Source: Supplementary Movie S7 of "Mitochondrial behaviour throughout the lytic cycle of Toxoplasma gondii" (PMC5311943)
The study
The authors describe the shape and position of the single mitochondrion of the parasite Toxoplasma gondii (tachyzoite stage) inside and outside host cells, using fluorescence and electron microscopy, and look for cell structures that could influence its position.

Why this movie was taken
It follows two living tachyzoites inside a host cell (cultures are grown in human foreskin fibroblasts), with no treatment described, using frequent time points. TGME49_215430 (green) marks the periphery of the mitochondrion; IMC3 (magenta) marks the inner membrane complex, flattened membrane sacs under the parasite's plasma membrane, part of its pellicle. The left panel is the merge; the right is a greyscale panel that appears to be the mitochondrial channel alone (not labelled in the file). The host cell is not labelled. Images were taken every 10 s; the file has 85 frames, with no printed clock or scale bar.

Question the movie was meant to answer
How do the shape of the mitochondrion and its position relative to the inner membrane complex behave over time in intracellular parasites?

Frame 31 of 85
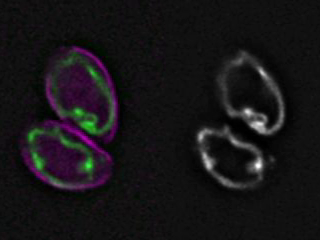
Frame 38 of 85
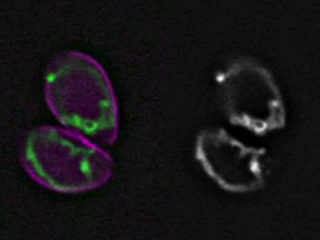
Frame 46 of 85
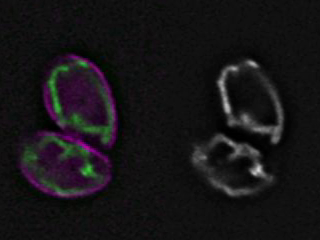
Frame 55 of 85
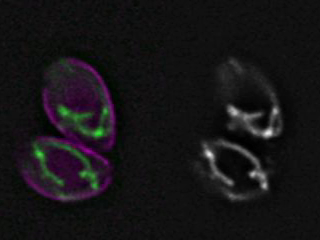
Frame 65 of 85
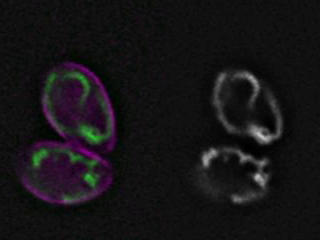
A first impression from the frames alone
Bright bead runs repeatedly in one direction along one flank. Seen: a bright bead descends the outer flank at about frames 29-37, again at about 46-55 with a pause midway, and again at about 67-72. Each run goes toward the sister and follows the same pellicle-apposed path. No comparable run back toward the pole is evident. Established: this parasite has one mitochondrion, and later work connects its lasso shape to actin and myosin. Inference: one-way, repeated, pausing motion looks more like directed transport or a travelling fold than random cytoplasmic jostling. The flank lies under the pellicle, where cortical microtubules or actin could act as a track.

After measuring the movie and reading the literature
Bright mitochondrial corner slides along a parasite's flank
In one parasite in one movie, a bright spot on the single mitochondrion moved down the same side three times in 14 minutes, and late in two of those three runs it sat at the corner of a small loop between two mitochondrial strands; what moves it was not tested.

What could not be tested comes first. There is one movie with usable timing, one plane or projection, no drug and no matrix label, so the cause of the movement, the continuity of the membranes and any general direction are open. The four other movies opened could not help.

What is seen is real. A bright bead on the outer flank of the upper parasite runs from the far pole toward the mitochondrial knot beside the sister in 3 of 3 flank runs, with 21 of 25 measured steps forward. It covers about 2, 2 and 1.3 micrometres, fast at first and then almost stalling. The third run is joined across one frame without a visible bead. The outline of the inner membrane complex is steady, so focus drift is unlikely.

The first description needs narrowing. Late in 2 of 3 runs the bead lies about half a micrometre inside the outer tubule, at the corner of a small loop. Two strands lie ahead of it in 8 of 28 bead frames and behind it in none. An enclosed hole occurs on this flank only in frames 37-42, 53 and 55 of 85; the third run has none. A broader feature travels back toward the pole at frames 21-26, the sister shows both directions, and three runs alone give a sign p of 0.25.

A moving corner or junction between two strands is the best reading for the first two runs, at about 60%. Measurements against it: most bead frames show one strand only, and the loop does not close cleanly. At a fixed threshold the first loop shrinks from 44 to 17 square pixels in frames 38-40, but a small hole remains at frame 42, and the second falls from 190 to 39 with a missed frame between. A retracting branch end, or a crossing in the third run, remains possible. Cargo on a cortical track fits least, because the bead leaves the cortex; a motor pulling the strand is untested.

The paper uses this movie to show stable contacts and mentions only brief extensions. Fig 6d shows the bead at 05:10 without comment. The outer strand stays 3-4 pixels from the membrane complex in frames 35-38 and 53-54 but is measured at 6-8 pixels in frames 39-41 and 6 at 55, so stability holds for most, not all, of the runs.

The nearest paper opened describes branch points sliding in the single mitochondrion of Crithidia. What is left is an apparent case in one Toxoplasma tachyzoite; five searches found no report of it there.

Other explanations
(a) Bulbous end of a retracting free branch lying on the flank, about 20-25%. For: f47-48 bright segment with bright upper end and dim flank behind; single ridge early. Against: enclosed hole in A and B.
(b) Crossing of a tilted or sweeping strand with the flank, no junction, about 10-15% for A/B and about 35% for C. For: strand sweeps sideways f62-68; single plane or projection not stated. Against: pure focus drift is not supported, since the IMC outline is steady.
(c) Cargo, nucleoid or bulge carried by a motor on a cortical track, under 10%. For: 3 of 3 flank runs one way, with pauses, 21 of 25 steps forward. Against: leaves the cortical path in 2 of 3 runs; mean about 20 nm/s with stalls; 3 runs in one flank give two-sided sign p = 0.25, and f21-26 goes poleward. A motor pulling the strand itself is untested and not excluded.
(d) Noise, drift, repeated frames: under 2%.

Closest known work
Nearest, opened: PMC6310254, single mitochondrion of Crithidia; branch points 'observed to migrate along tubules', sliding 2.8 events per 30 min. Same kind of event; different phylum, matrix label, and no repeated direction toward a knot in the passages read. What is left as new: apparent sliding of this kind in a Toxoplasma tachyzoite, in the same direction in 3 of 3 flank runs of one cell.
PMC11486366, opened in part: Toxoplasma lasso shape and inheritance need MyoA and F-actin; passages read concern shape and division, not seconds-scale sliding.
PMC9845740, abstract opening only: IMC10-LMF1 pellicle tether.
PMC11494354, abstract opening only: ER network with tension-driven shrinking; different organelle.

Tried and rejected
First bead tracker jumped to the knot after f37 and f54; replaced by prominent peaks. Frame-to-frame kymograph correlation was noisy and hit its limits. Automatic toward/away counts over both parasites showed no consistent bias (prominence 30, wide gap: 5 v 5 upper, 4 v 3 lower; narrow gap: 1 v 4 and 3 v 1), but missed the visible run A, so failed its positive control; it gives no support for general one-way flow. Per-frame best-threshold hole areas suggested smooth closure; fixed thresholds weakened this, so I withdrew it. Row scanning also finds a separate inner strand at f3-20, gap 17-21 px, not linked to a bead. Outer strand-to-IMC gap is 3-4 px in most frames but 6-8 px at f39-41 and 6 px at f55, so 'the outer strand stays put' is kept only for f35-38 and 53-54.

